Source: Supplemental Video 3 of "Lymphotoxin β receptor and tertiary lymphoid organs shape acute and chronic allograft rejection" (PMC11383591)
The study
TLOs are lymph node-like structures that form in chronically inflamed tissue. The authors use mouse kidney transplantation, manipulate the lymphotoxin pathway and image TLOs under the kidney capsule in living, anaesthetised mice.

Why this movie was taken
To follow transferred CD4 T cells in TLOs before and after antigen. Hosts are RIP-LTα mice, which develop kidney TLOs spontaneously, with CD11c-YFP bone marrow. OT-II T cells and NP-specific B cells were transferred one day before imaging; antigen was NP-ovalbumin in alum, injected i.p. Three two-photon recordings sit side by side: 0 (no antigen), 1 day and 3 days after immunization. Cyan: capillaries (Evans Blue); green: dendritic cells (YFP); red: B cells (CellTracker Red); blue: OT-II cells (CFP). Lines are cell tracks. Recordings lasted about 30 min per location and are looped to fill the composite; no running clock is shown. Scale bars are present but too small to read (50 µm in the matching figure).

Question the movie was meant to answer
How do OT-II T cells move within TLOs before antigen and at each time after it, and do the three time points differ?

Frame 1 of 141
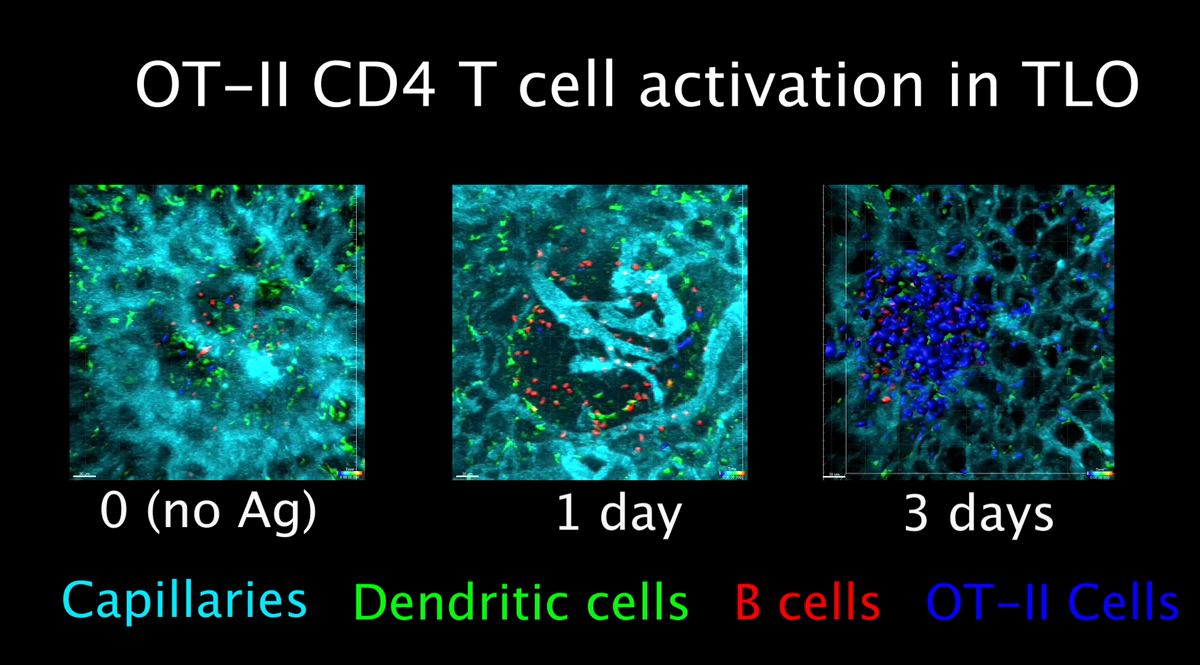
This tertiary lymphoid organ sits among the capillaries under the kidney capsule, where RIP-LTα mice build lymph node-like tissue because lymphotoxin drives stroma and vessels to recruit lymphocytes. In lymph nodes, naive T cells enter through specialised venules, crawl rapidly and scan dendritic cells. OT-II cells recognise an ovalbumin peptide on MHC II; cognate antigen normally slows them into long dendritic-cell contacts, after which they divide and regain motility. NP-specific B cells can capture NP-ovalbumin and present the same peptide, seeking T-cell help. The experiment asks whether this sequence also occurs inside a kidney TLO.

Without antigen, sparse OT-II cells already share gaps in the Evans Blue-labelled vasculature with dendritic cells and transferred B cells, so the partners reach the TLO without immunization. At day 1, OT-II cells remain few, while B cells and dendritic cells lie around large vessels crossing the infiltrate. At day 3, OT-II cells form a dense aggregate with dendritic cells and some B cells interspersed; its cells are drawn as solid bodies, which makes it look fuller and hides partners behind them. That abundance fits antigen-driven proliferation, but arrival of cells primed elsewhere, retention, or differences between the sites imaged could contribute. One frame cannot show motility; the tracks must reveal whether cells roam or arrest.

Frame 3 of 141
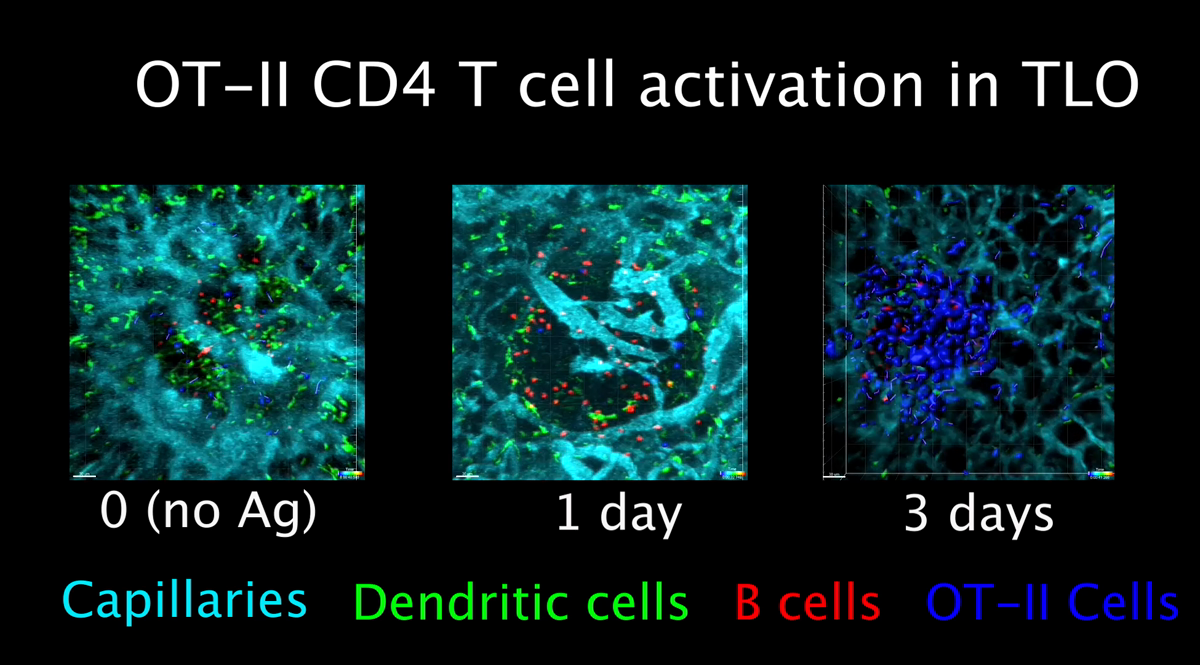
Before antigen, OT-II cells are already crawling through the TLO. Within two frames, several leave short, fairly straight tracks pointing in different directions, both in the dendritic cell-rich gaps and among nearby capillaries. That fits the scanning of naive T cells in lymph nodes, where stromal networks and CCR7 ligands support rapid movement; whether the same cues act here is a guess. Most B cells in the same gaps shift little.

At day 3, short tracks emerge around the lower margin of the OT-II aggregate, so at least some of its cells are motile rather than locked in place; crowding hides those inside. The few day 1 OT-II cells show no comparable tracks yet, too little to call arrest. More dendritic cells appear in the no-antigen gaps as the vessel pattern also changes, which suggests a shift in imaging depth rather than recruitment.

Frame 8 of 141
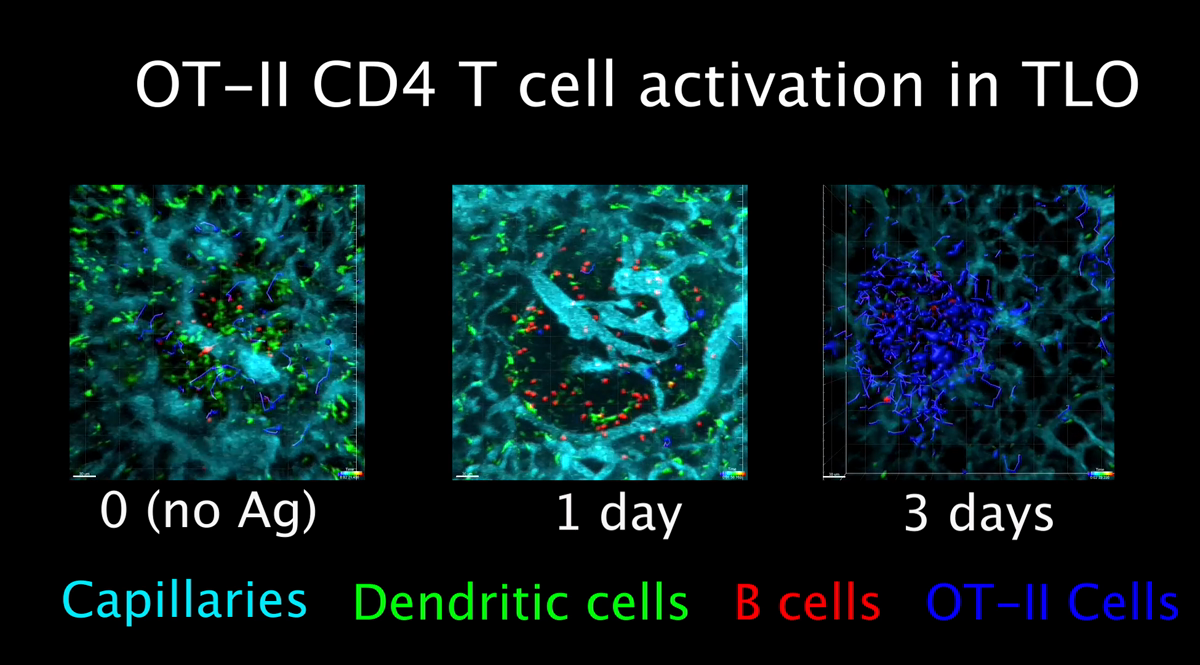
At day 1, the few OT-II cells already move unevenly. Those beside the large vessels leave only short tracks, while one in the upper gap draws an arc of several cell lengths, much like the no-antigen cells. Cognate recognition could hold some of them, since T-cell receptor signalling raises calcium and strengthens integrin adhesion, keeping a T cell on its antigen-presenting cell. Stable contacts with dendritic or B cells are not resolved here, however, and the cells are few.

Without antigen, OT-II cells keep roaming. Their tracks lengthen with straight runs and sharp turns, along dendritic cell-rich gaps and out between capillaries, as expected of scanning without a stop signal.

At day 3, tracks now run throughout the aggregate as well as at its edge, so many cells inside are crawling too. Others move between capillaries well outside it. The aggregate nevertheless keeps its outline, so its cells probably mill locally, perhaps held by chemokines or stroma, rather than disperse together.

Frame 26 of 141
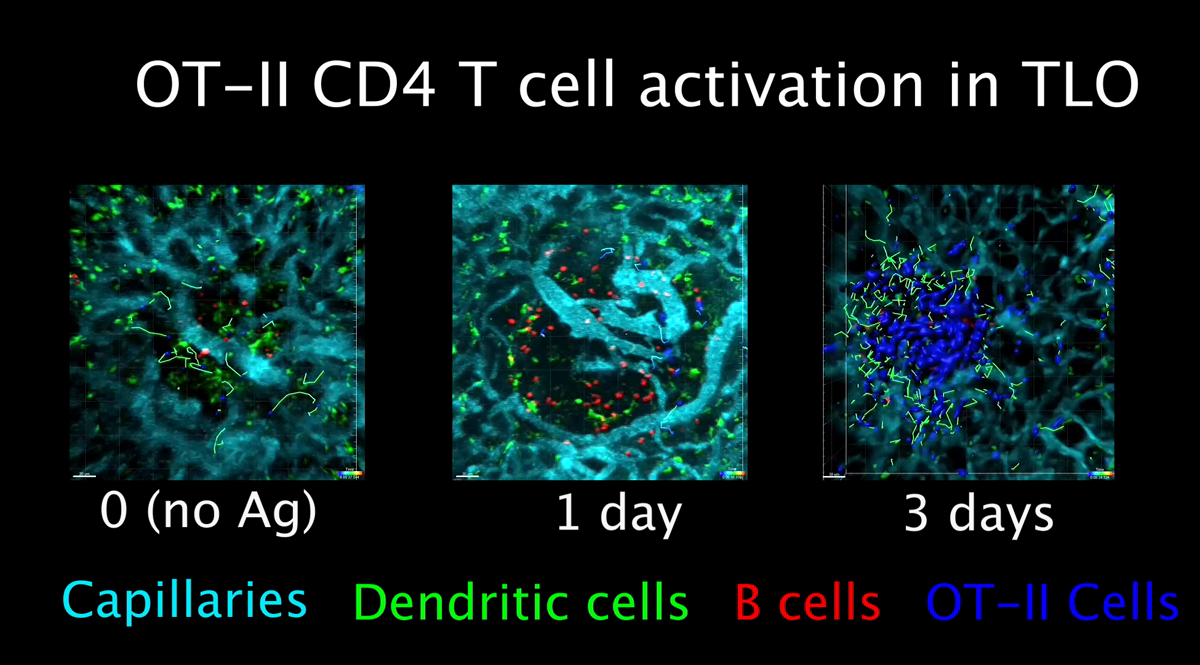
Before antigen, OT-II cells keep roaming: their recent paths span several cell lengths with runs, turns and wide curves, mostly through the dendritic cell-rich gaps. They do not settle, as expected of T cells finding no cognate peptide. The tracks show only recent movement and their hue marks elapsed time, so they no longer match the OT-II label.

At day 1, movement stays mixed: a few OT-II cells draw open paths beside the large vessels, one crossing the outer vessel's border, while others stay nearly in place. Mixed brief and longer contacts with antigen-presenting cells could produce this, but contacts are unresolved.

At day 3, short, kinked tracks crowd one flank and the rim, so those cells crawl with frequent turns. The dense core shows few tracks, but its OT-II cells are drawn as solid, merging bodies that can cover the paths behind them, so held cells and hidden movers cannot be told apart. The cluster still does not disperse.

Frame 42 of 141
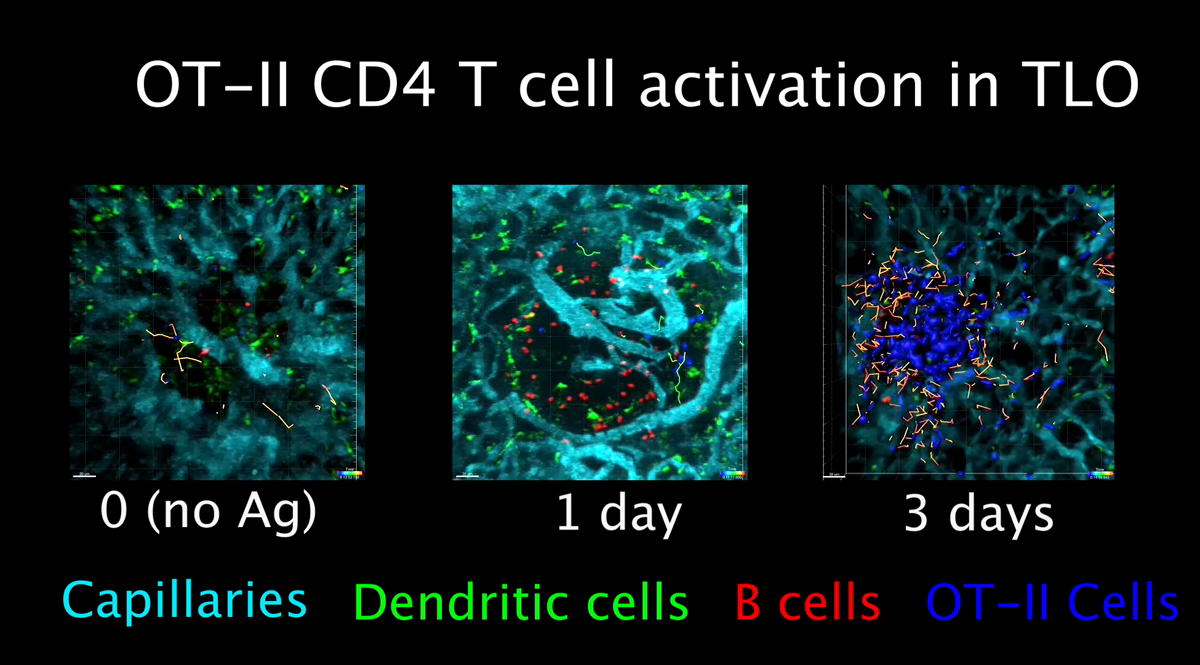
At day 1, some OT-II cells are clearly migrating: one draws a long, winding path through the gap beside the large vessels and another curves along the upper infiltrate, while a few near the vessels move little. Perhaps only some cells are engaging antigen, or contacts are brief; in infected lymph nodes, low antigen gives continuous movement where high antigen gives arrest (PMC6743022). The track time-hue lags the other recordings only slightly, because each day 1 frame covers about 17 s against 20 s in the others, so playback does not explain the short paths.

At day 3, OT-II cells keep crawling on one flank, along the lower fringe and between nearby capillaries, changing direction often, while the cluster stays put. Individual motility without dispersal suggests local retention, probably by chemokine, stromal or antigen-presenting-cell cues. Solid OT-II bodies cover the core, so arrest there is unproven.

Without antigen, the remaining OT-II cells still make straight runs and turns. Fewer are tracked as dendritic cell signal also fades, more likely from focus drift or bleaching than from a biological halt.

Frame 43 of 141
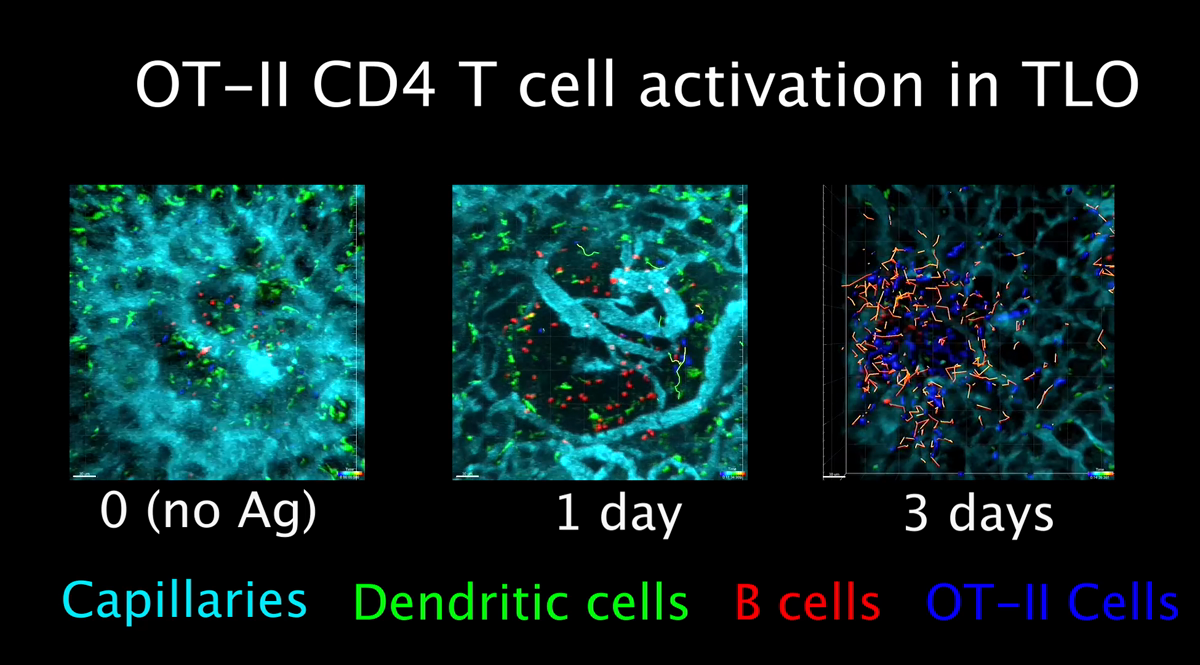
The no-antigen OT-II cells have not halted: this recording has looped back to its start, so their tracks vanish and dendritic and B cells brighten together. The restart sets the two ends of about 14 minutes, by the readout, side by side. Several OT-II cells lie in the dendritic cell-rich gap at the start but only one or two at its edge at the end, when all signals were fainter; the recent tracks there show continued scanning, not retention of the same cells. One bright B cell and its neighbouring vessel keep their places, so lateral tissue drift cannot explain the OT-II paths. The changed vessel texture supports a depth shift behind the earlier dendritic cell fading.

At day 3, most of the solid bodies marking OT-II cells drop out of the core in one frame, while vessels hardly change, so this is lost rendering of the cells, not dispersal or a depth jump. Without that cover, B cells appear inside the cluster and kinked paths run across much of the core, sparing only a central patch. Core cells were therefore crawling too, and the track-poor core was partly an effect of the covering bodies. Day 1 barely changes.

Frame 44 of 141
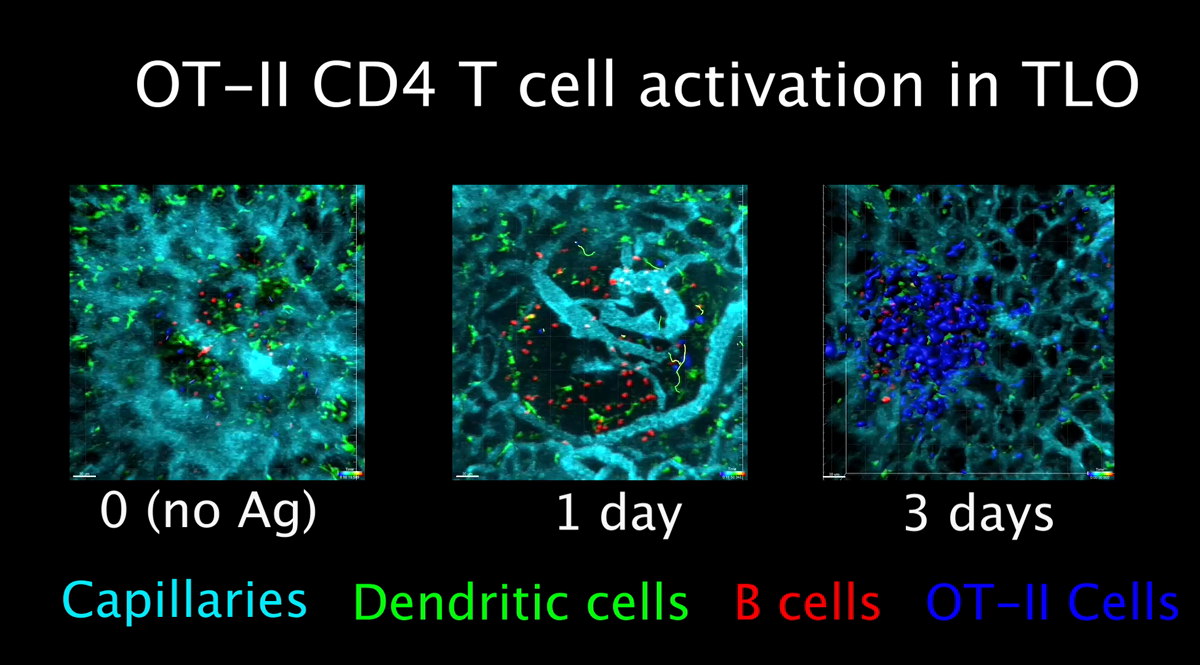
The day 3 OT-II aggregate has not refilled with new cells: its recording has restarted, wiping the tracks and returning to the dense starting cluster. With the two ends now adjacent, the cluster holds the same place among the same capillaries, although many of its cells were crawling. One bright B cell at its border lies almost where it did at the end, so the tissue is steady and some cells stay put. An elongated OT-II-labelled object above the cluster also keeps both place and outline, so it may be a static fluorescent structure rather than a held T cell. The stable cluster supports local retention, probably by antigen-presenting cells, chemokine or stroma, without showing which.

The abrupt thinning one frame earlier was lost rendering of cell bodies. Vessel and dendritic cell signals had also dimmed gradually through the loop, as focus drift or bleaching would produce; some cell exit cannot be excluded. At day 1, the few OT-II tracks beside the large vessels barely advance. Without antigen, dendritic cells brighten again in the OT-II gaps just after the restart, too soon to judge recruitment.

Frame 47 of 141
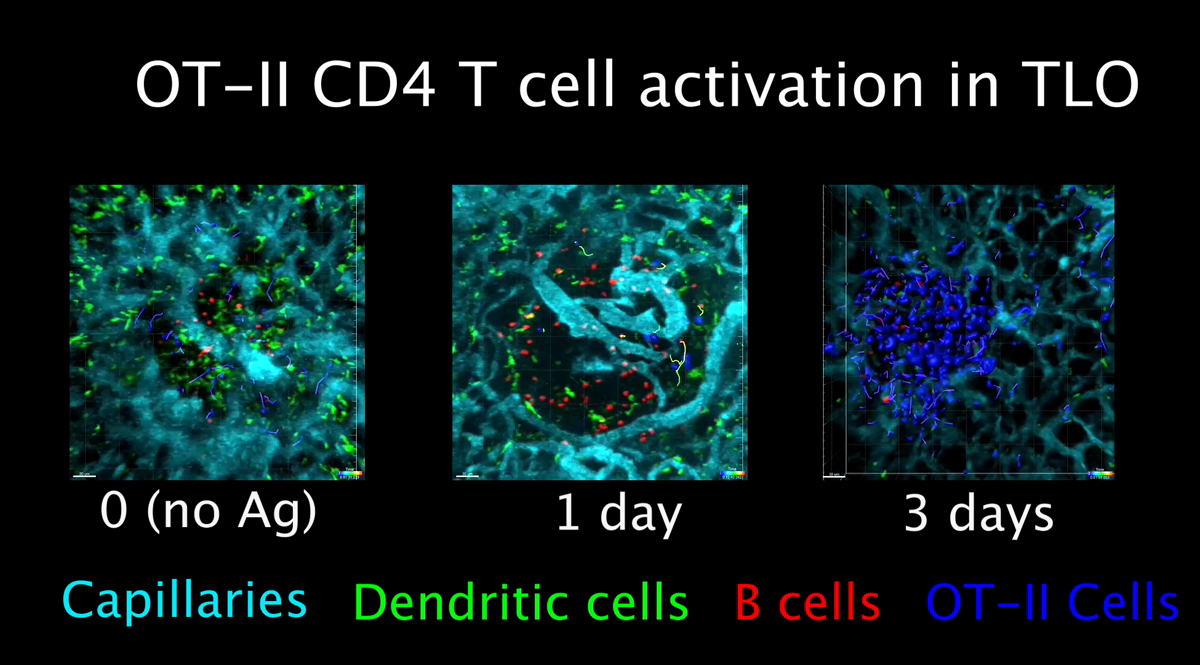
Without antigen, OT-II cells start roaming almost at once: within three frames of the restart, most tracked cells in the gaps and among nearby capillaries draw straight runs of a few cell lengths in varied directions, some already with a turn. Neighbouring B cells hardly shift, so this is active crawling, not tissue motion. It is a replay of the opening minutes, not independent confirmation. Dendritic cells again emerge together in the gaps while vessel texture changes and an outlying B cell fades, which favours a depth shift over recruitment.

At day 3, OT-II tracks ring the aggregate, thickest along its lower fringe, and appear between distant capillaries. Individual cells stand out in the core but few visible paths lie there; the solid cell bodies again cover part of it, so this is weak evidence for antigen-presenting-cell contacts. The mixed rim directions give no sign of mass exit.

At day 1, the few OT-II paths barely extend. They belong to the later part of a loop that restarts at a different moment, so they cannot be matched to these opening minutes.

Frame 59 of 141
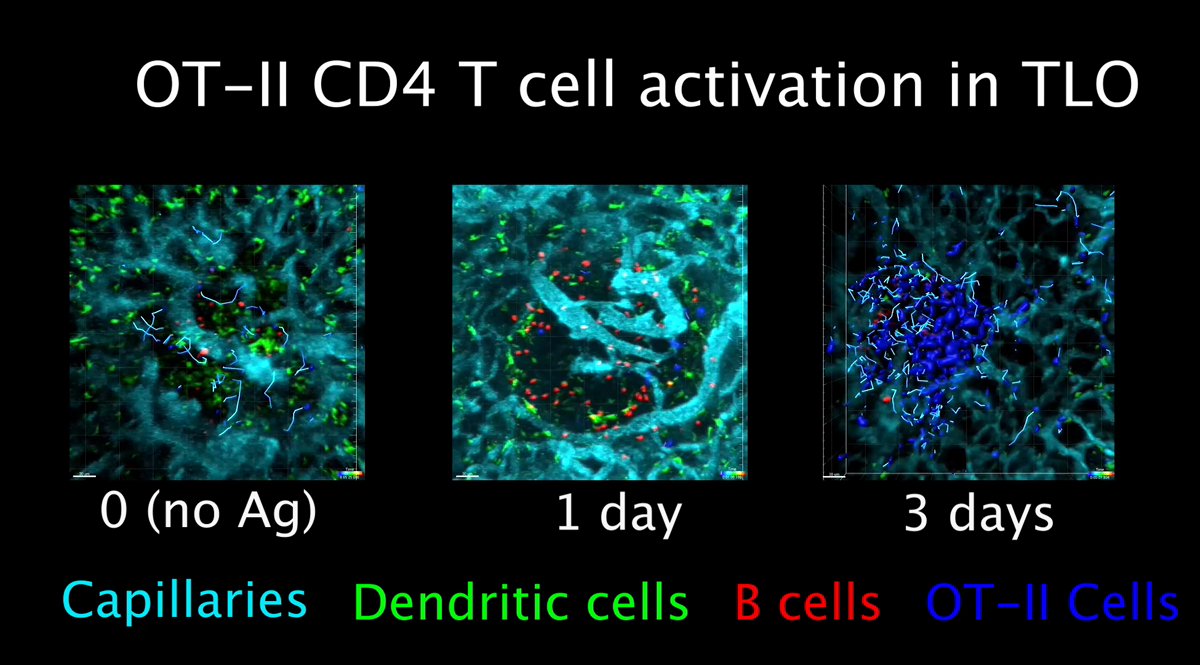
At day 1, the OT-II cells keep to the neighbourhood of the large vessels. This recording has now restarted, wiping its tracks: a small group of OT-II cells lay beside the vessel bend at the end, where the start shows an elongated cell and one or two others. The last paths before the restart spanned several cell lengths there, so cells had crawled or gathered at the bend rather than arrested uniformly, although a depth shift could also change how many are seen. B cells and dendritic cells line the same lower compartment at both ends, which suggests stable organisation, probably set by stroma and chemokines. The day 1 loop covers about 15 minutes, like the others, so playback speed does not explain the short paths.

Without antigen, OT-II cells extend long runs and curves through the gaps and between capillaries. At day 3, short kinked paths fill one flank and the lower fringe, while the opposite core shows few. Solid OT-II bodies cover that core, so local searching is clear only where paths are exposed.

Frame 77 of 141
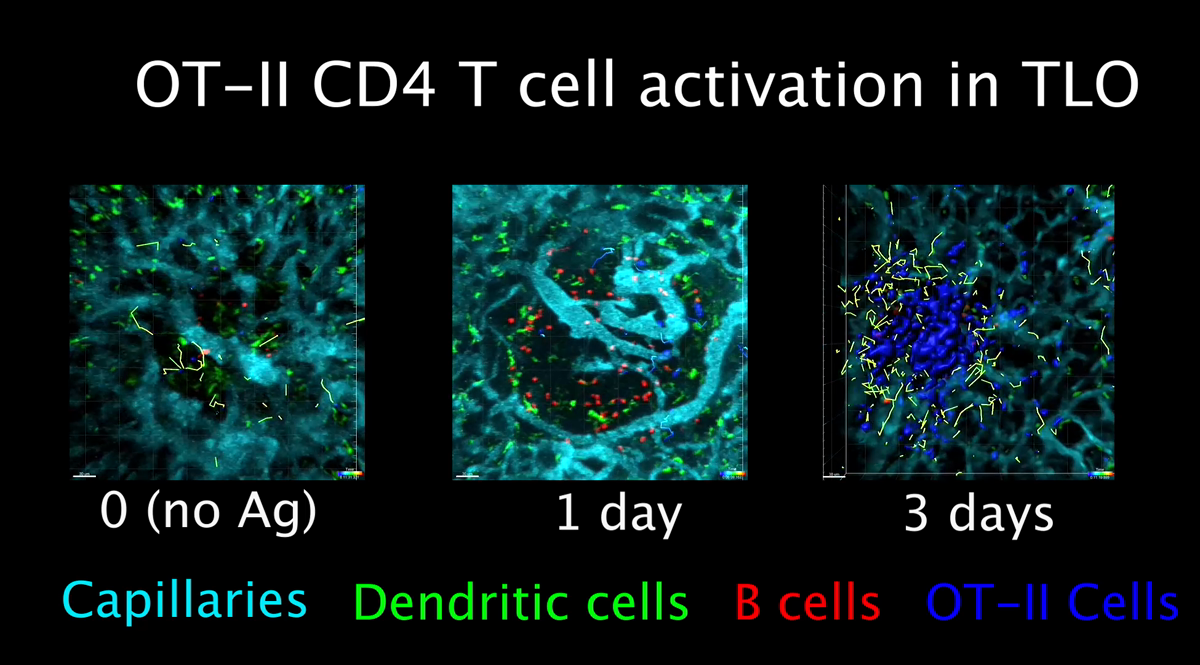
At day 3, OT-II cells keep searching around the aggregate while its centre stays put. Short paths turn sharply along one flank, the rim and the lower fringe, pointing in many directions, so the cells mill locally rather than leave as a stream. The elongated OT-II-labelled object above the cluster again keeps place and outline, more like a static fluorescent structure than a crawling or held T cell. OT-II signal thins on the flank although recent tracks persist there, so fading or depth change is likelier than mass departure.

Without antigen, fewer OT-II cells are tracked, but some curve widely around the dendritic cell-rich gap near the bright B cell, consistent with scanning one niche repeatedly.

At day 1, one OT-II cell curves through the upper gap, while others beside the vessels travel little. At a similar stage of their loop, more no-antigen cells had made long paths. This lends some support to partial slowing, probably by antigen contacts, but too few cells are tracked to establish it.

